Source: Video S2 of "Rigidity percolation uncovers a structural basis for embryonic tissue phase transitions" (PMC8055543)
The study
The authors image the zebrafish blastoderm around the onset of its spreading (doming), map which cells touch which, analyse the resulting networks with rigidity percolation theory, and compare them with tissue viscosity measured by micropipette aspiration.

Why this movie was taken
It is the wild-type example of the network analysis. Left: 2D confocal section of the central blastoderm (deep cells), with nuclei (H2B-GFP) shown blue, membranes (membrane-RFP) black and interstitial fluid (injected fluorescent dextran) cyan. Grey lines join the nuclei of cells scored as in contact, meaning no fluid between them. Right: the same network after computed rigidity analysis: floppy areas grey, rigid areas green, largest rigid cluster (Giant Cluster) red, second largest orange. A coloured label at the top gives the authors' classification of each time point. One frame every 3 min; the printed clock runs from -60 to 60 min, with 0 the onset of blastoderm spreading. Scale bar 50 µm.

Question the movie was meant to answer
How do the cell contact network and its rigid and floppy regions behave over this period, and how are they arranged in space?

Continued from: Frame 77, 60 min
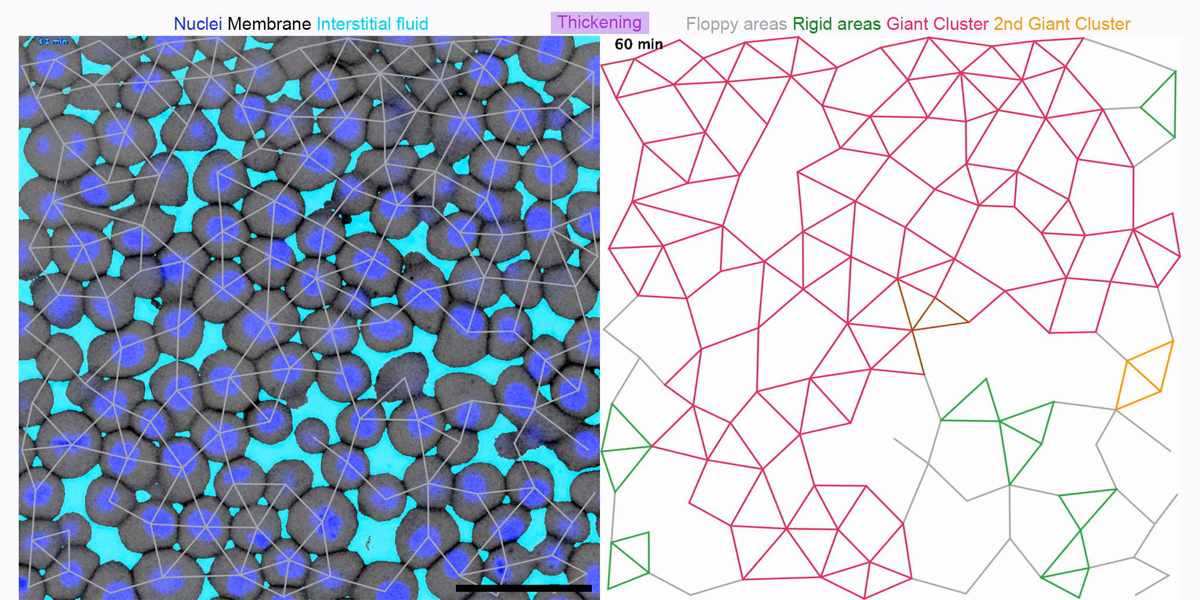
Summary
Deep cells of the blastoderm form a contact network in which adhesion flattens shared interfaces and interstitial fluid fills the gaps. Each contact limits how neighbours can move, so losing a modest number near a threshold of about four per cell (PMC13278970) can free the whole tissue. From -60 to -9 min, cells divided repeatedly and fluid pools opened and closed, yet one Giant Cluster spanned most of the section and cells away from the edge kept about 4.4 contacts. At 0 min, as spreading began, fluid rose from about 9% to 16% of the section within 3 min, contacts were down to about 3.6, and the Giant Cluster shrank from nine in ten cells to one in six. By 9 min nearly half of all links were floppy, and fluid peaked near 17% at 12 min. Cells exchanged neighbours while rigidity partly returned elsewhere at 21 min and remained patchy through 39 min. By 51 min a Giant Cluster again held about four-fifths of cells, and at 60 min it persisted except mainly toward the lower right. Mitotic rounding probably helped loosen contacts and re-adhesion probably helped restore them, but many poorly connected cells were in interphase, so other changes in adhesion or crowding probably contributed.

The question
The contact network goes from rigid, to rigid islands separated by floppy links, and back to largely rigid. The Giant Cluster is smallest at 9 min, when about half of the links still lie in small rigid patches; what is lost is their joining into one spanning cluster. Rigid cells form triangulated patches. Floppy cells form chains and open loops around fluid pools, and the dominant patch moves from lower right (0-9 min) to left (21-39 min). Rigidity changes more sharply than contact number: from 39 to 51 min the Giant Cluster roughly triples its share of cells while interior contacts stay near 4.2-4.3, as expected near a percolation threshold. The movie answers this clearly for one section of one embryo. It is only partial on timing and cause: maps are recomputed every 9-12 min, edges truncate neighbourhoods, and contacts out of plane are missed. Viscosity is not measured here, but in the paper's aspiration video the blastoderm example at 0 min is drawn in several times farther than those at -60 and -30 min, and about twice as far as those at 30 and 60 min.

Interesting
1. Mitosis does not always detach a cell: at 30 min an anaphase cell was a well-connected Giant Cluster node. Local crowding or adhesion may set the outcome. I am fairly confident of the observation, less of the cause. Test: track contacts through division in 3D, with cadherin levels reduced or divisions blocked.

2. Many interphase cells bordered wide fluid during fluidization (3-18 min). Adhesion may recover slowly, or weaken independently of division. In the paper's Chk1-overexpressing embryo, where divisions are slowed and less synchronous, the Giant Cluster also breaks up near onset but is large again by 12 min, so division timing may set how long the floppy state lasts. Confidence is moderate, because depth shifts could mimic gaps and that is one embryo. Test: image tagged E-cadherin and myosin in 3D, and measure contact angles against time since division.

3. The dominant rigid patch moved rather than regrowing in place. Simulated networks of uniform connectivity near threshold can place their rigid cluster anywhere (PMC13278970), so its position may be chance, or may follow locally timed division and re-adhesion, rather than a fixed tissue pattern. Confidence is low from one embryo. Test: track lineages, compute rigidity every frame in several embryos, and compare it with local cell-cycle phase.

